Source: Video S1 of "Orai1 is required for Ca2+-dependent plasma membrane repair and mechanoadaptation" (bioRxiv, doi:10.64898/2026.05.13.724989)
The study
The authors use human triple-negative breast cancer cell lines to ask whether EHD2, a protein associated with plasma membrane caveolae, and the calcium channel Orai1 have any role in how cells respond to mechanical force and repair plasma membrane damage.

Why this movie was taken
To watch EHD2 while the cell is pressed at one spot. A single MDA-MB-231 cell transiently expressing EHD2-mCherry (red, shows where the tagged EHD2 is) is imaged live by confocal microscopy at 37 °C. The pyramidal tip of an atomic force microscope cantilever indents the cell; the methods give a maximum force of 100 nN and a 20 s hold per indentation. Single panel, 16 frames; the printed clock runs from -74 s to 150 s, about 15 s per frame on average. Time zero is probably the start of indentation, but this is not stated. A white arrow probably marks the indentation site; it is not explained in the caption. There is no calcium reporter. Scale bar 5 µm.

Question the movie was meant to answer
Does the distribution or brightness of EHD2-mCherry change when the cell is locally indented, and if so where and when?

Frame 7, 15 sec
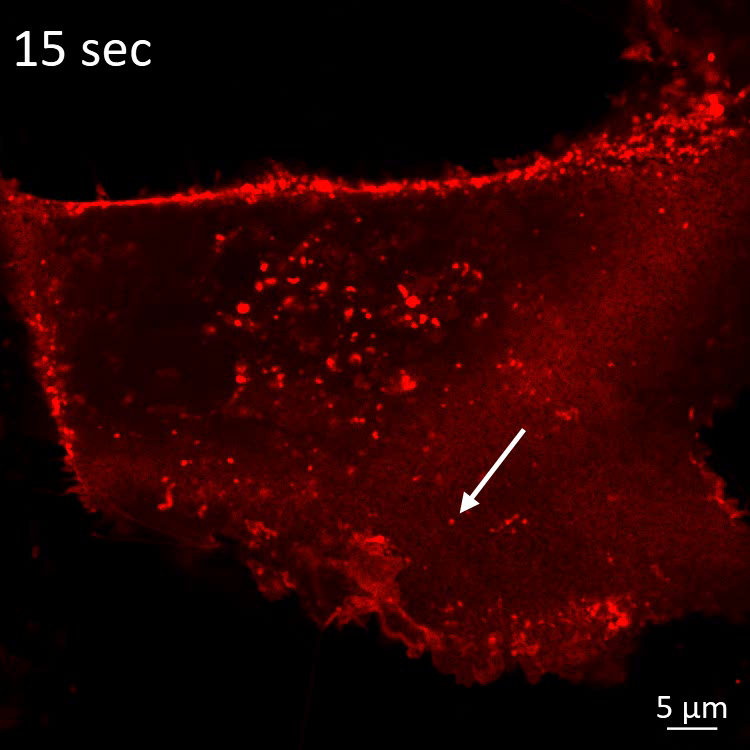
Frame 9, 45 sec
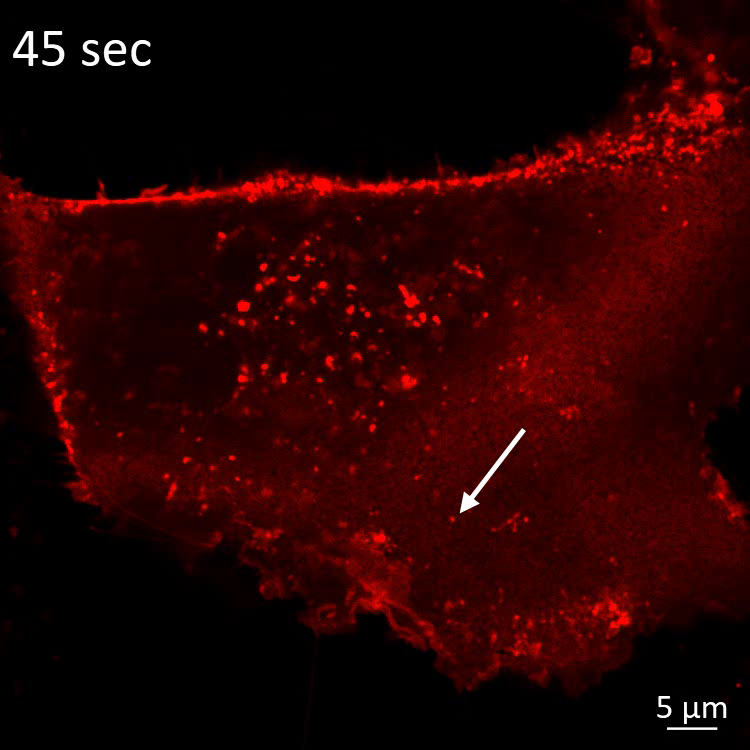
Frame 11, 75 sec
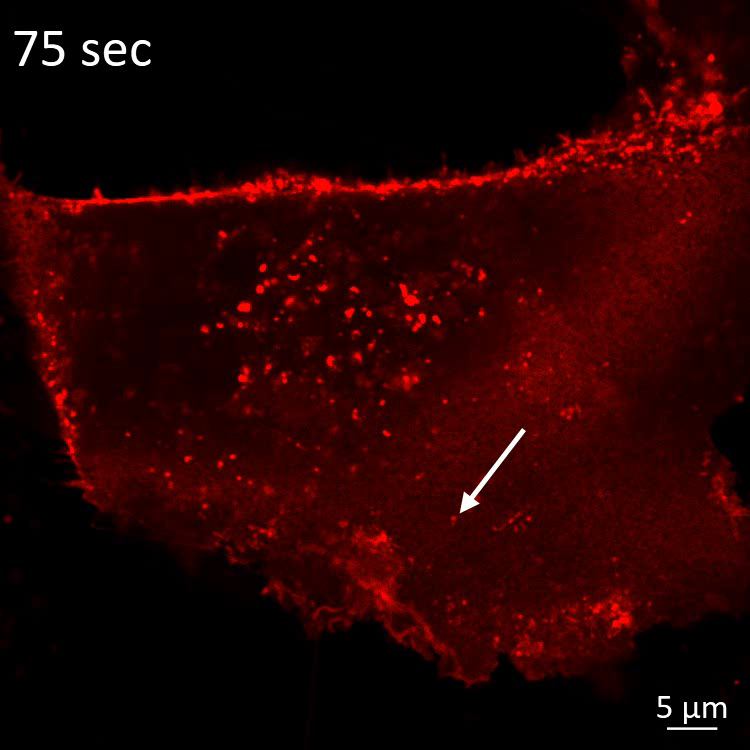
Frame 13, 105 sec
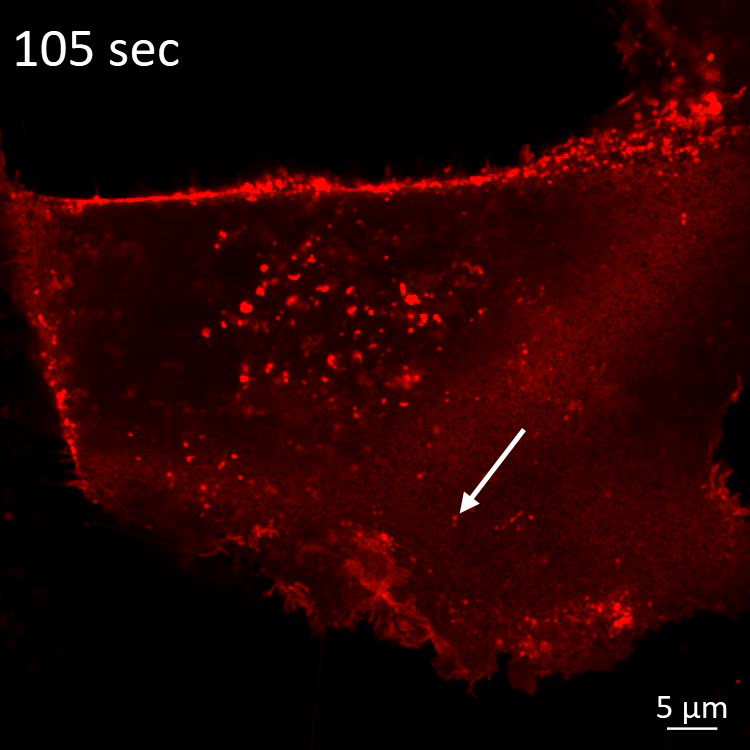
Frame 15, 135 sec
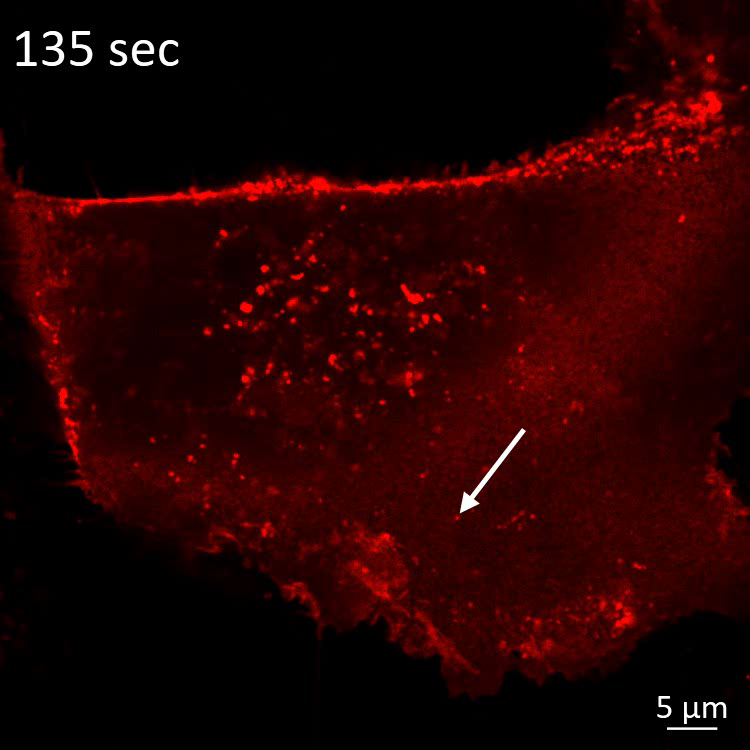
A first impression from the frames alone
A single compact EHD2 dot appears at the pit's centre just after indentation and outlasts the pit. In the frames, the diffuse EHD2-mCherry falls in a patch nearly 2 µm wide at 0 s. By 15 s the patch has refilled, and a dot about half a micrometre across lies near its former centre. It persists to 150 s without growing into a ring or patch. EHD2 is known to form membrane-bound oligomers, in other cells around caveolar necks. Inference: force or a small tear may nucleate a self-limiting EHD2 assembly on bent membrane that remains after the load is gone. A docked vesicle, a spot brought into focus, or material left by the tip are alternatives.

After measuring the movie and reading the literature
An EHD2 dot remains where a cell was pressed
In the one cell filmed, a tiny dot of the membrane protein EHD2 appears where a fine tip pressed and, although it dims, is still there more than two minutes later; the paper already reports this local build-up, but says it fades quickly.

The decisive tests are missing: no membrane dye, caveolin, mCherry-alone, sham or wound-marker control exists in the material, and only one cell was filmed with EHD2. What follows is therefore what one cell shows.

When the tip presses, EHD2-mCherry drops in a patch about 1.6 µm wide, in one frame (0 s), by 38 grey levels against 6-17 for the deepest nearby dips in other frames. At 15 s the surround is level again and a dot sits about 0.2 µm from the pit's centre. No other pixel in the cell both dips and gains as strongly. The dot is 0.40-0.49 µm wide, close to the width of a resident EHD2 spot, rides with the cell to about 0.1 µm, and is present in all ten remaining frames. Chance, focus, bleaching and the drawn arrow do not explain it. The observation holds, with two corrections: it briefly gains a weak second lobe, and it fades. Its contrast falls to 0.69 of the early value, while 37 resident spots stay at a median of 1.00; 16% fall as far.

The biology is mostly in the paper. Its Figure 3 claim is that EHD2 gathers within seconds at the indentation, with a rise in 12 cells and a spot pictured in one. The difference is duration. The text says the signal dissipates quickly after unloading, and the pictured spot is gone by 103 s. Here the drift-tracked, background-normalised signal within 0.6 µm is 1.46x at 15 s and 1.46x at 150 s; within 0.4 µm it falls from 2.04x to 1.78x. A fixed 0.4 µm window falls from 2.12x to 0.97x, because the cell slides about 0.8 µm. Drift can imitate dissipation in this movie; how the authors placed their window is unknown, and their pictured loss looks real.

The mechanism is untested. EHD2 forms rings on curved membrane, and the authors cite papers placing it at muscle wounds, but at zebrafish laser lesions EHD2a did not accumulate. A fold of ordinary labelled membrane, or a captured vesicle, would look the same. The pit also appears with the calcium reporter R-GECO in one other movie (0.18 of surround, restored by 20 s) and most simply marks the tip displacing cell from the focal plane.

So this is the paper's known recruitment, with a modest hint that loss can be slower than stated. Repeats with tracked windows and a membrane dye would test both lifetime and specificity.

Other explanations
1. Membrane folded, pinched or drawn in by the tip, brightening any membrane label without specific EHD2 recruitment (about 30%, overlapping with the main reading). For: compact, cell-locked, at the pit. Against: nothing in these data; no membrane-only control.
2. EHD2-positive vesicle or existing spot displaced into the plane or docked (about 15%). For: such granules are common and some move; slight excess at the site in frames 1 and 3. Against: no spot in frames 4-5; no motion relative to the cell for 135 s.
3. Material left by the tip (about 5%). For: would stay fixed to the cell. Against: it has the size of other EHD2 spots; fading neither supports nor excludes it.
4. Tip reflection or autofluorescence (under 2%). For: a very bright dot in S3 appears at frame 120, gone by 155 while the cantilever is still in view at frame 160; it may be local calcium or the tip. Against: the S1 dot outlasts the pit and drifts with the cell.
5. Noise, compression or chance (under 1%).

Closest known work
Nearest: the source paper itself (PMC13193018 and preprint, opened): same cells, assay and focal EHD2 rise. Left as new: only that in 1 cell the dot, dimmed, is present at 150 s, against 'dissipated quickly'.
It cites Marg 2012 and Demonbreun 2016 for EHD2 at laser lesions in muscle, at the shoulder of the repair cap; not opened (not returned by searches).
PMC10831942 (opened): zebrafish laser lesions; EHD2a roughly constant, caveolar proteins do not accumulate: contrary result, different injury and cell.
PMC13427840 (opened in part): EHD2 ring-like filaments on curved membrane and at caveolar necks; no indentation.
PMC10846623 (opened): EHD2 in adipocyte membrane; no local-injury recruitment in passages found.
PMC5640515 (abstract only): EHD proteins maintain caveolae under repeated stress; no local indentation.

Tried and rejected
Chance appearance (event-rate detector; pixel null for dip and gain together, 0 other pixels): rejected. Focus or bleaching jump: rejected. Arrow-hidden spot moving into view: rejected, though pixels under the arrow cannot be seen. Tip glow as in S3: rejected for S1. Unattached debris: rejected by co-motion. Pit as true EHD2 loss: not supported. Unchanged persistence of the dot: rejected by comparison with 37 resident spots. S2 knock-out and rescue movies as red-dot controls: uninformative, because of changing calcium signal, display range and resident spots. Searches for EHD2 at AFM indentation sites found only the source paper.

